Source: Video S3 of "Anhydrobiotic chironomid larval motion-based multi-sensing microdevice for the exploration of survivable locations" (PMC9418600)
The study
Larvae of the African sleeping chironomid, Polypedilum vanderplanki, can be stored dried with their metabolism suspended. The authors place about 10 larvae in water on a glass slide with interdigital comb electrodes (nickel, teeth 80 µm wide, gaps 20 µm) and test whether the device can report larval activity as a voltage, without external power for the sensing.

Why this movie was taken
It is one of a pair recorded on this device at 30°C; this one was taken just after the larvae were put on it, the other at a later time. Left panel: real-time data-logger trace (red) of voltage between the electrodes, 2 mV and 1 s per division, with clock times above the 6 s window. Right panel: synchronized USB camera view of the larvae in a round water-filled PDMS pool over the electrodes. No stain or fluorescent marker; colours are natural. The clock advances by about 76 s over the movie. No scale bar; a larva is about 2 mm long.

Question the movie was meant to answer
At this time after placement, what do the larvae do, and what does the voltage trace show alongside them?

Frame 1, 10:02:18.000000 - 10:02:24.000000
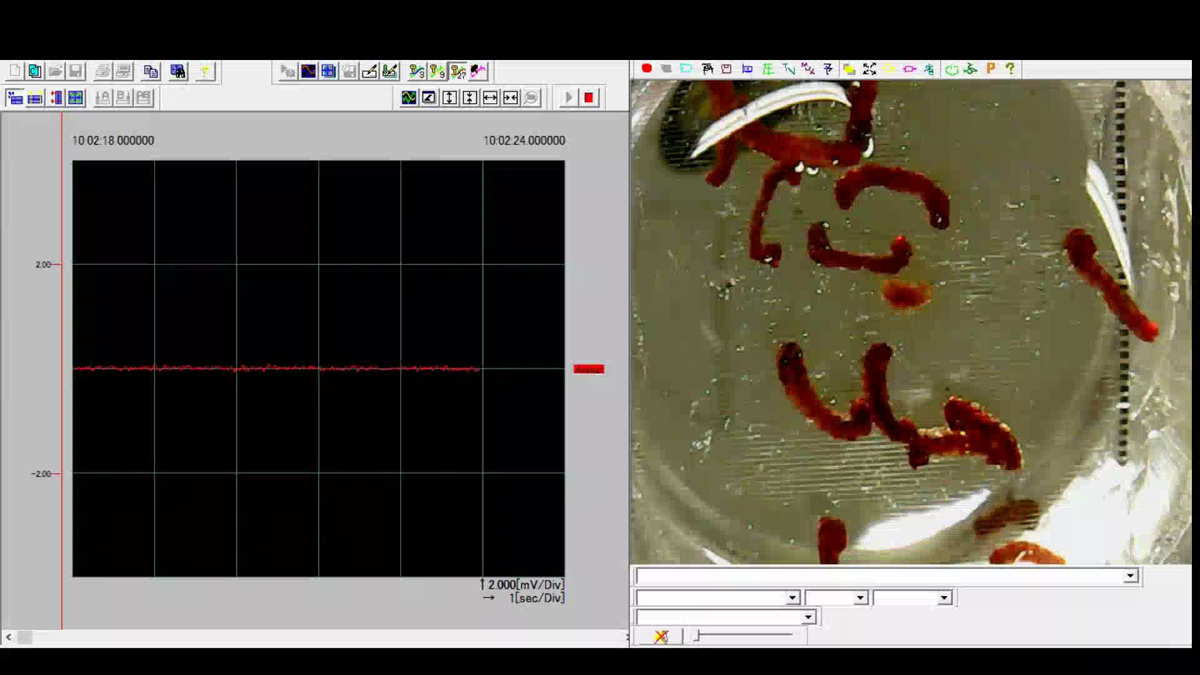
The system is a group of about ten *Polypedilum vanderplanki* larvae in shallow water over comb electrodes. Each active larva is a segmented, soft-bodied tube in which muscles pull against pressurised haemolymph. In chironomid larvae generally, the ventral nerve cord drives alternating contraction of the two sides for swimming by whole-body bending, while the prolegs grip for crawling. Their deep body colour fits the haemoglobin that chironomids carry dissolved in the haemolymph. This species survives desiccation by replacing body water largely with trehalose, so larvae can be stored dry and revived.

The experiment asks whether movement yields a measurable voltage. A bending larva could disturb the charged layer where water meets nickel by touching the metal or stirring the water; muscle potentials might contribute, but one trace cannot separate these sources.

Now the larvae are short, dark and opaque with rough outlines, and they lie in different postures: several are bent into C, U or hook shapes, whereas one near the pool edge is almost straight. In other work, a dried larva of this species is rigid, slightly curved and wrinkled, without clear segments (PMC8904844), so these probably still hold much of their dried form. A small, translucent body near the centre could be a shrunken larva, a fragment or dried material. The voltage lies within about 0.05 mV of zero, so whatever the larvae did over these seconds produced no clear electrical deflection.

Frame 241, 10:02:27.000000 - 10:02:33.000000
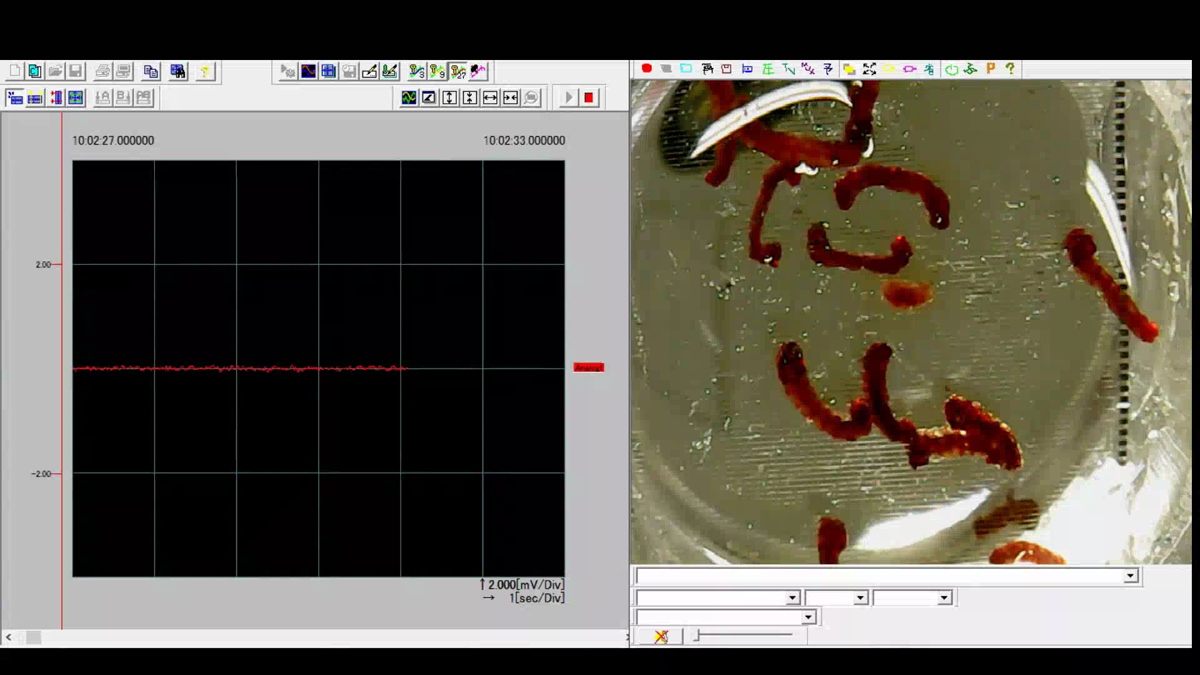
The larvae are almost motionless: over about 8 s every visible body keeps the same C, U or hook-shaped bend, with no swimming stroke, crawling or head or tail swing. The voltage stays flat near zero, with ripple of about 0.1 mV from peak to peak, so the electrodes' quiet matches the animals' stillness. This gives a baseline, but does not yet show that movement would produce a signal. The varied bends are therefore not signs of active muscle, and the small body near the centre stays put as well.

Probably these are dried larvae just placed in water, still folded as they dried. In other work on this species, larvae revive within about an hour (PMC2982815) or take about two and a half hours on average to become fully active (PMC8904844), as water enters, the trehalose glass dissolves, and nerve and muscle presumably regain their ion gradients. Resting, chilled or dead larvae would look the same over so short a time.

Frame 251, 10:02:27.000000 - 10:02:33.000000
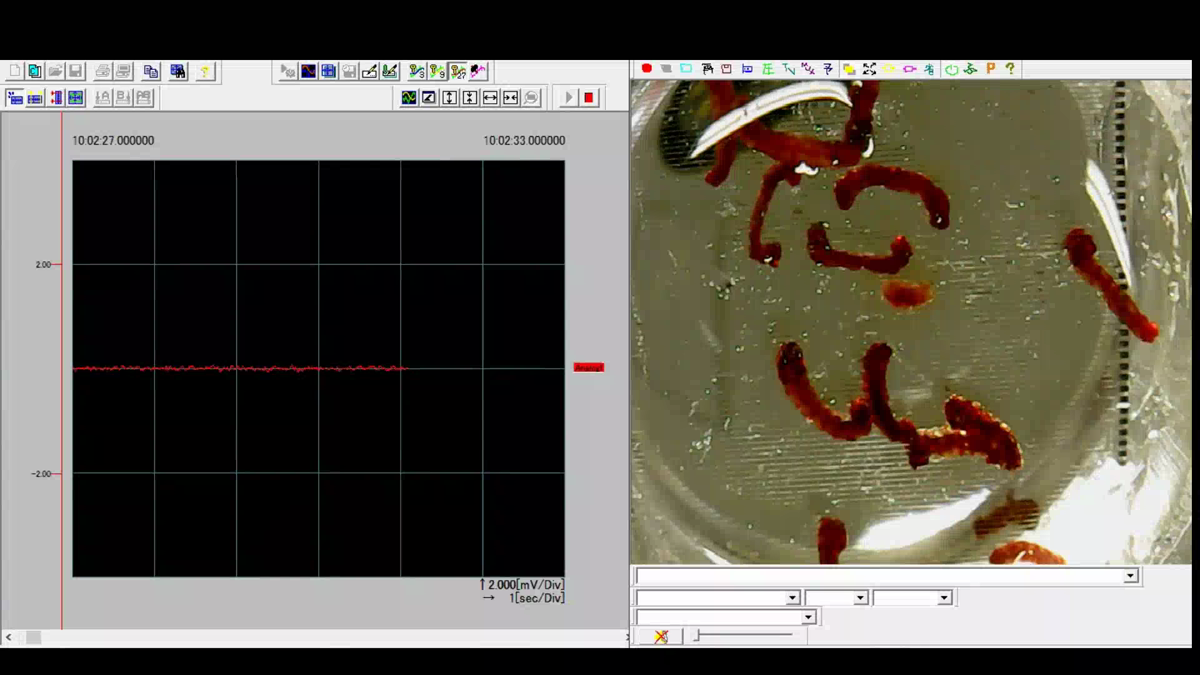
The larvae did not visibly change: each keeps the same bend and position, including the two touching near the pool's centre and the straight one at its edge, with no head lift, tail flick or stroke. The voltage trace ends at the same point as before, still flat near zero, so little or no new recording time has passed and this frame barely extends the period of stillness.

It therefore cannot separate larvae still taking up water from resting, chilled or dead ones. If they are rehydrating, water entry and recovery of nerve and muscle would be far too slow to show here. The pairing of still bodies with a quiet electrode remains a baseline only; whether the device responds to larval activity needs a moment when a larva actually moves.

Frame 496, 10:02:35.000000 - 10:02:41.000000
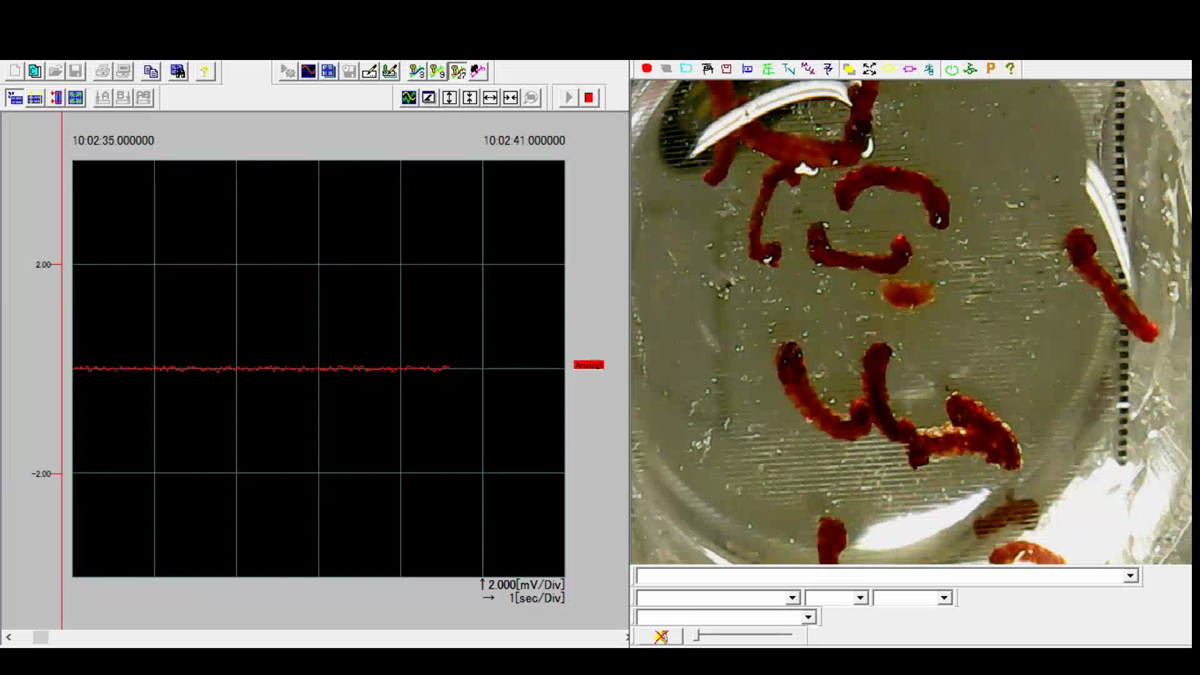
The larvae still do not swim or crawl, but one body is slowly changing shape. In the touching group's end pair, the free end of the folded larva creeps away from its neighbour by a little under 0.1 mm, about the width of one electrode tooth, over roughly 8.5 s. The other larvae keep their bends to within a few hundredths of a millimetre, and the electrode voltage stays flat, with ripple far below 1 mV.

Movement this slow and steady is unlike a larval stroke, which is over in a fraction of a second to a second. It is what a folded body would probably do as its cuticle softens and takes up water; a slow pull from the water surface or from its neighbour could do the same. The lack of any active bending in about ten larvae for roughly 17 s suggests a common cause, such as all still being too dry for nerve and muscle to work. The device is at 30°C, so chilling is a weak explanation, while death and a shared resting state after handling remain possible.

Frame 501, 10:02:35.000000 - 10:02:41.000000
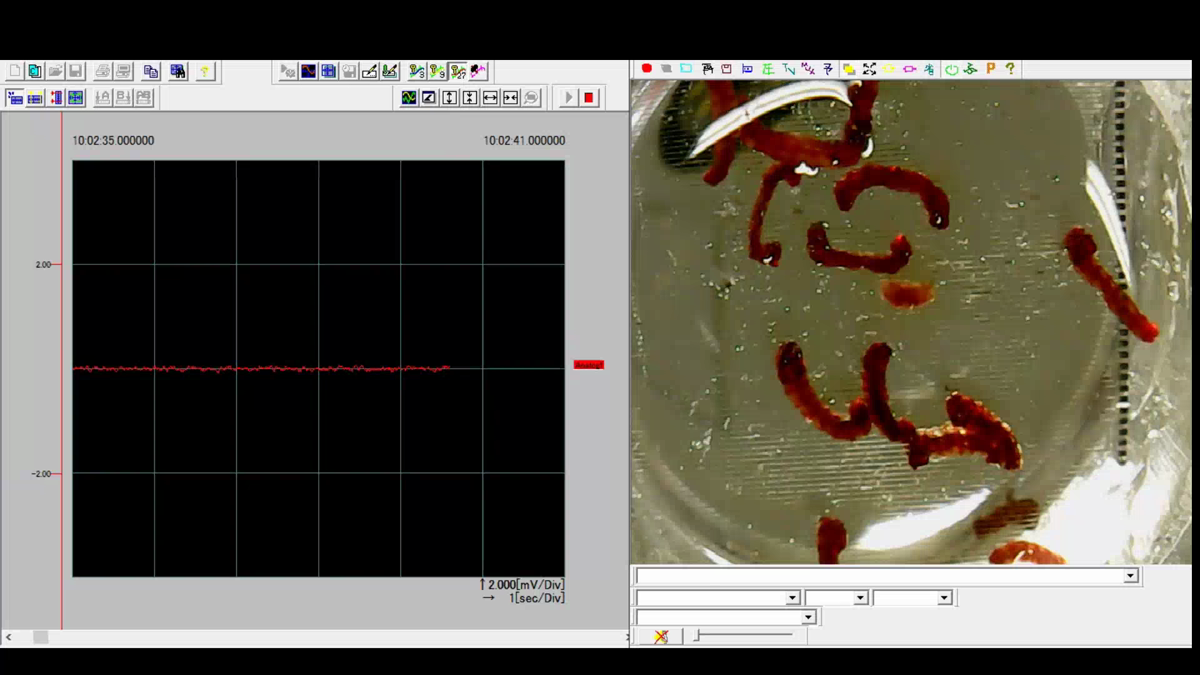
The larvae did not visibly change. Each keeps its bend, including the group in contact and the straight larva lying across the pool's edge, and no head or tail end shifts; even the slowly creeping end advances too little to see in this fraction of a second. The voltage trace ends at the same point in its window, still flat near zero, so little or no new recording time has passed. This frame therefore cannot separate larvae too dry to move from resting or dead ones.

Overall swelling would not be expected to show yet, since in this species the body enlarges over tens of minutes in water (PMC8904844). Likewise, a flat trace cannot exclude slow leakage of ions or trehalose from the bodies, since that could affect both electrodes alike and leave no voltage difference between them.

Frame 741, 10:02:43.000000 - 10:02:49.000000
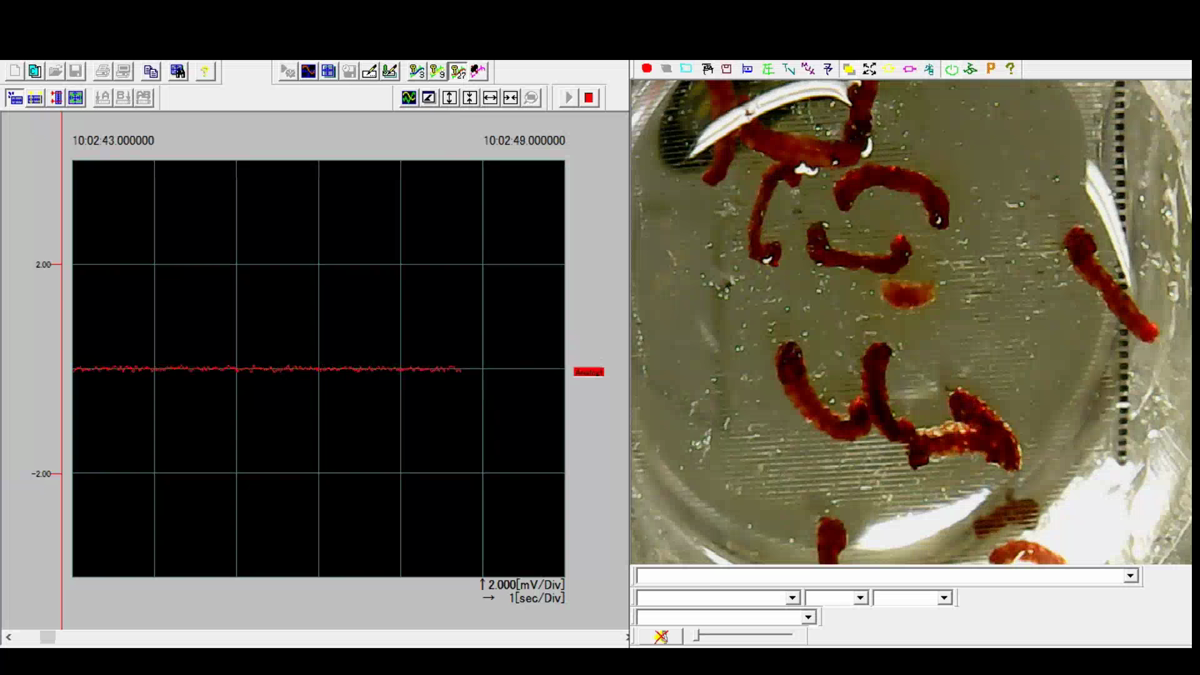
The folded larva in the end pair keeps opening slowly: its free end creeps a further 0.07 mm or so away from its neighbour over about 8 s, most of it within about 2–3 s in the middle of the interval. No larva makes a stroke, lifts its head or crawls, and the electrode voltage holds within about 0.01 mV of zero, with the same fine ripple.

The opening is now uneven in speed but still in one direction, as if the body slips a little at a time against its neighbour while it softens. A very weak contraction could look similar. In other chironomids, hydrated larvae exposed without a tube or sediment often wriggle or search for cover, so a whole group resting quietly here seems less likely, though not excluded. Incomplete rehydration remains my preferred guess, but dead larvae could unfold in the same passive way. Heartbeat and gut movements cannot be resolved in these opaque bodies, so the lack of strokes does not prove that all internal activity is absent.

The ripple persists while almost nothing moves, so it is probably instrument or electrode noise rather than a larval signal.

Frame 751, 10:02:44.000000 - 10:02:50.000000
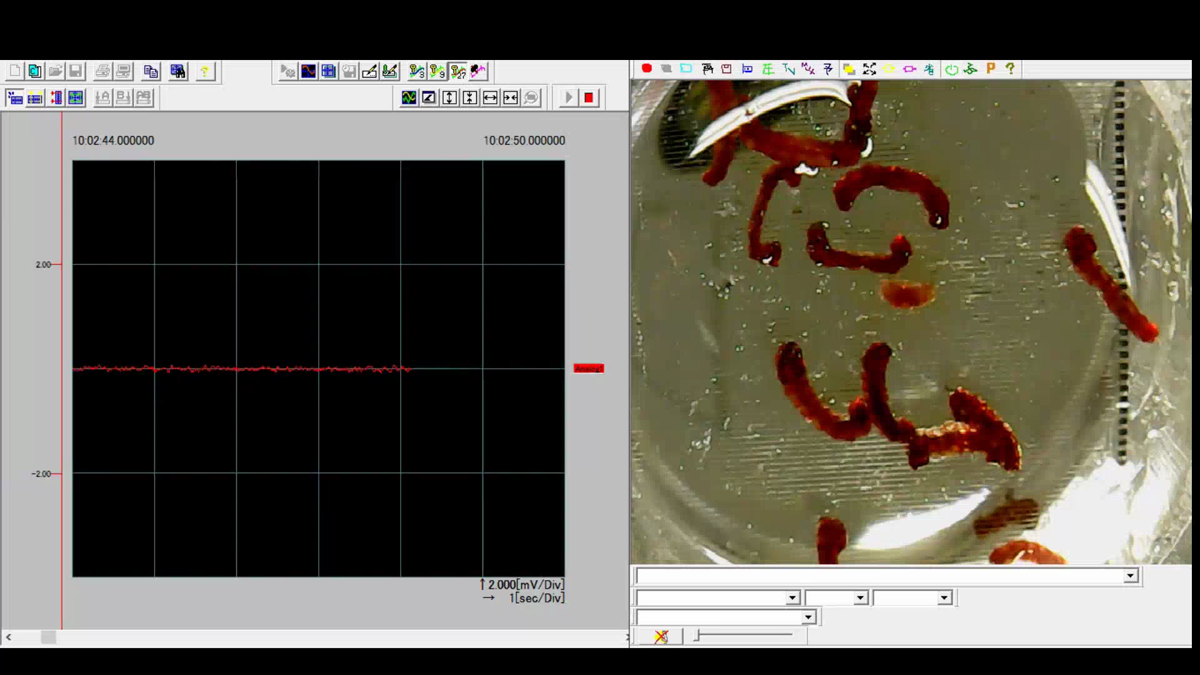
The larvae did not visibly change. Only about 0.4 s of new voltage has been recorded, and every body keeps its bend and its contacts with neighbours, while the voltage stays near zero with ripple of roughly 0.1 mV from peak to peak. In other chironomids a swimming stroke takes only a fraction of a second, so even this short interval could have caught one, but none occurs.

This does not separate incompletely rehydrated larvae, still my preferred guess, from resting or dead ones. The ripple also sets a limit on the baseline: any electrical activity in nerve or muscle that reached the electrodes at well under 0.1 mV would be hidden in it, so the flat trace shows that no large signal is present, not that the tissues are electrically silent.

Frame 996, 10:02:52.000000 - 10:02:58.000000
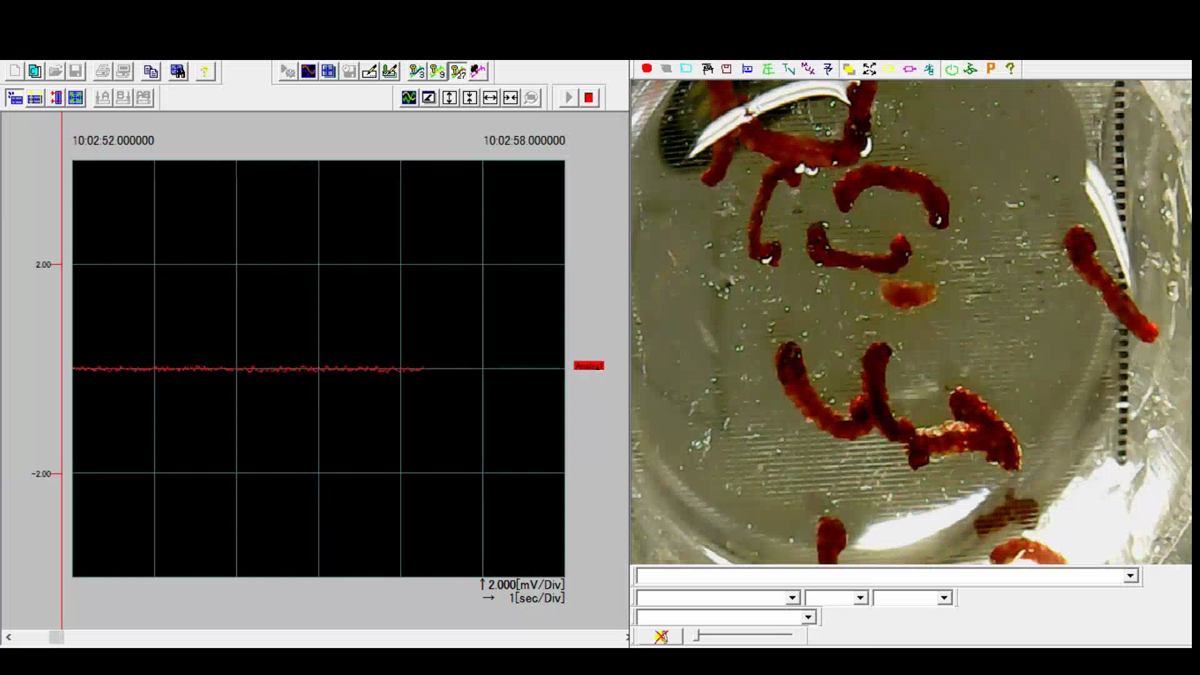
The larvae make no stroke for about 8 more seconds, but small slow shifts now occur in several of them. A larva partly hidden at the pool's rim jolts by a few hundredths of a millimetre within about 1 s, near 10:02:50. One end of the C-shaped larva creeps by a similar amount, and the opening larva of the end pair has almost paused. The voltage stays within about 0.025 mV of zero, with the same fine ripple and no deflection.

The electrode marks in view stay fixed, so these are shifts of the bodies rather than of the camera. Separate larvae moving at different times, slowly and slightly, fit bodies softening and releasing small folds or contacts as they wet. In a soft-bodied larva, haemolymph pressure and muscle tone set posture, and both would have to return after drying, so mostly fixed folds fit my guess of incomplete rehydration. Weak, scattered muscle efforts or small pulls from the water surface could give the same record, and dead larvae could share the passive part of it.

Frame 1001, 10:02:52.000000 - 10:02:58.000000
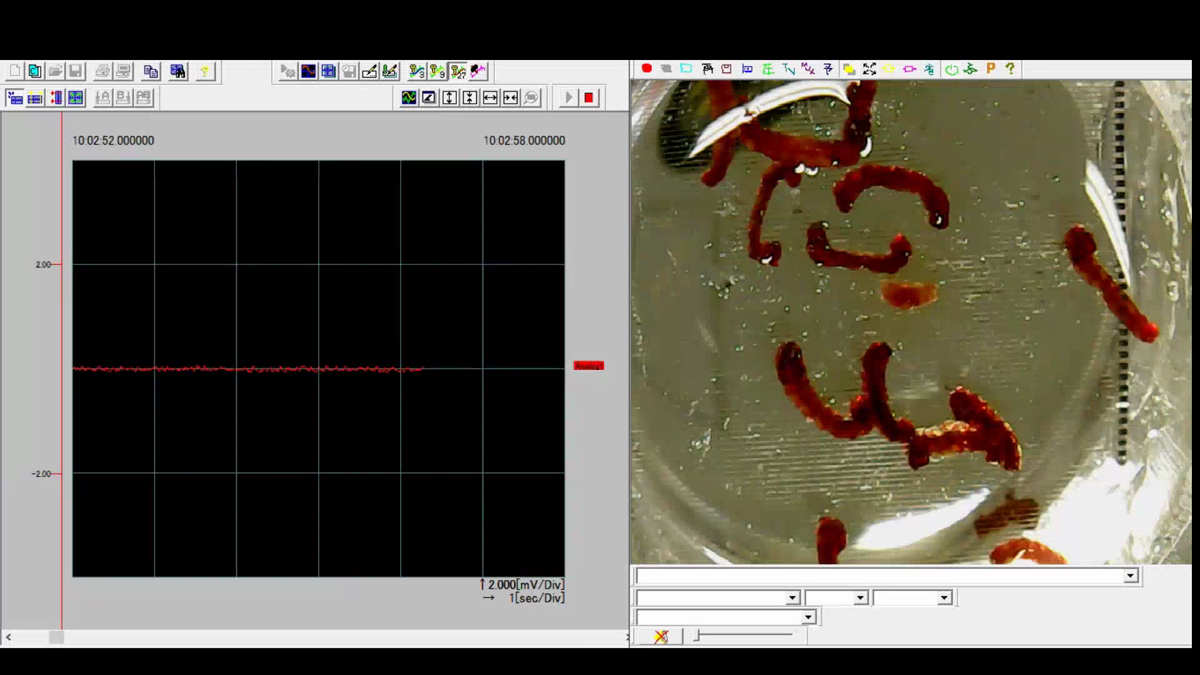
The larvae did not visibly change. Every body keeps its bend, the touching larvae keep their contacts, and no head or tail end moves. The voltage trace ends at the same point in its window, still flat near zero, so little or no recording time has passed. This pair of frames cannot separate incompletely rehydrated larvae, still my preferred guess, from resting or dead ones.

How the bodies are held is also uncertain. The straight larva lies across the pool's edge, and some bodies could be held by surface tension, as dried insects often are before they wet fully. If so, their contact with the electrodes would be poor, and the flat voltage would be a weaker test of what their tissues are doing.

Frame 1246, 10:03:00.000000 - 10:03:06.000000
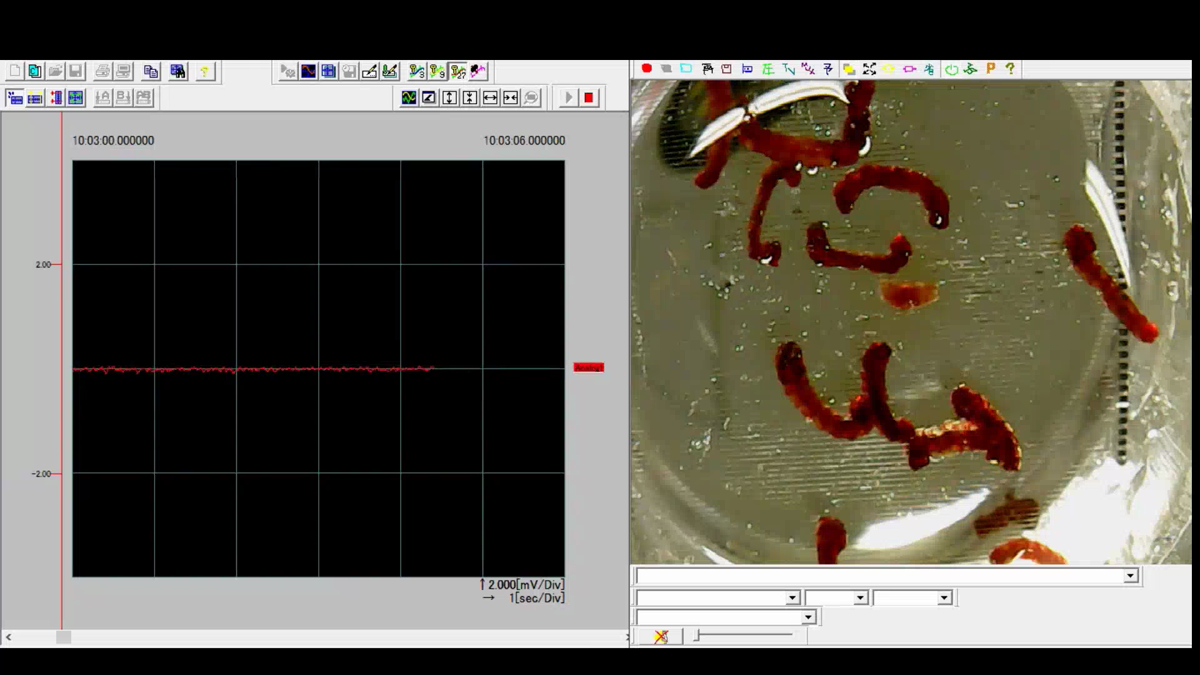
One larva in the cluster at the pool's far side now moves: near 10:03:02–10:03:03 its free end swings about 0.1 mm outward from its neighbour within roughly 1 s, then stays there. No return stroke follows. The folded larva of the end pair creeps open a little further, and the rest keep their bends. The voltage stays within about 0.02 mV of zero during the swing.

A quick, single, lasting shift could be a first weak contraction. It could also be a stuck end breaking free as it wets, which I find slightly likelier, because it lies beside the curved edge of the water surface, whose glint has been moving too.

The water beside the small central body has meanwhile become slightly more tinted than at the start, while open water elsewhere has not. The small body itself has broadened a little. Pigment or other soluble material is probably spreading from it, as would follow from wetting dried tissue or dried haemolymph. That needs no living muscle, so it supports wetting in progress without showing that any larva is alive.

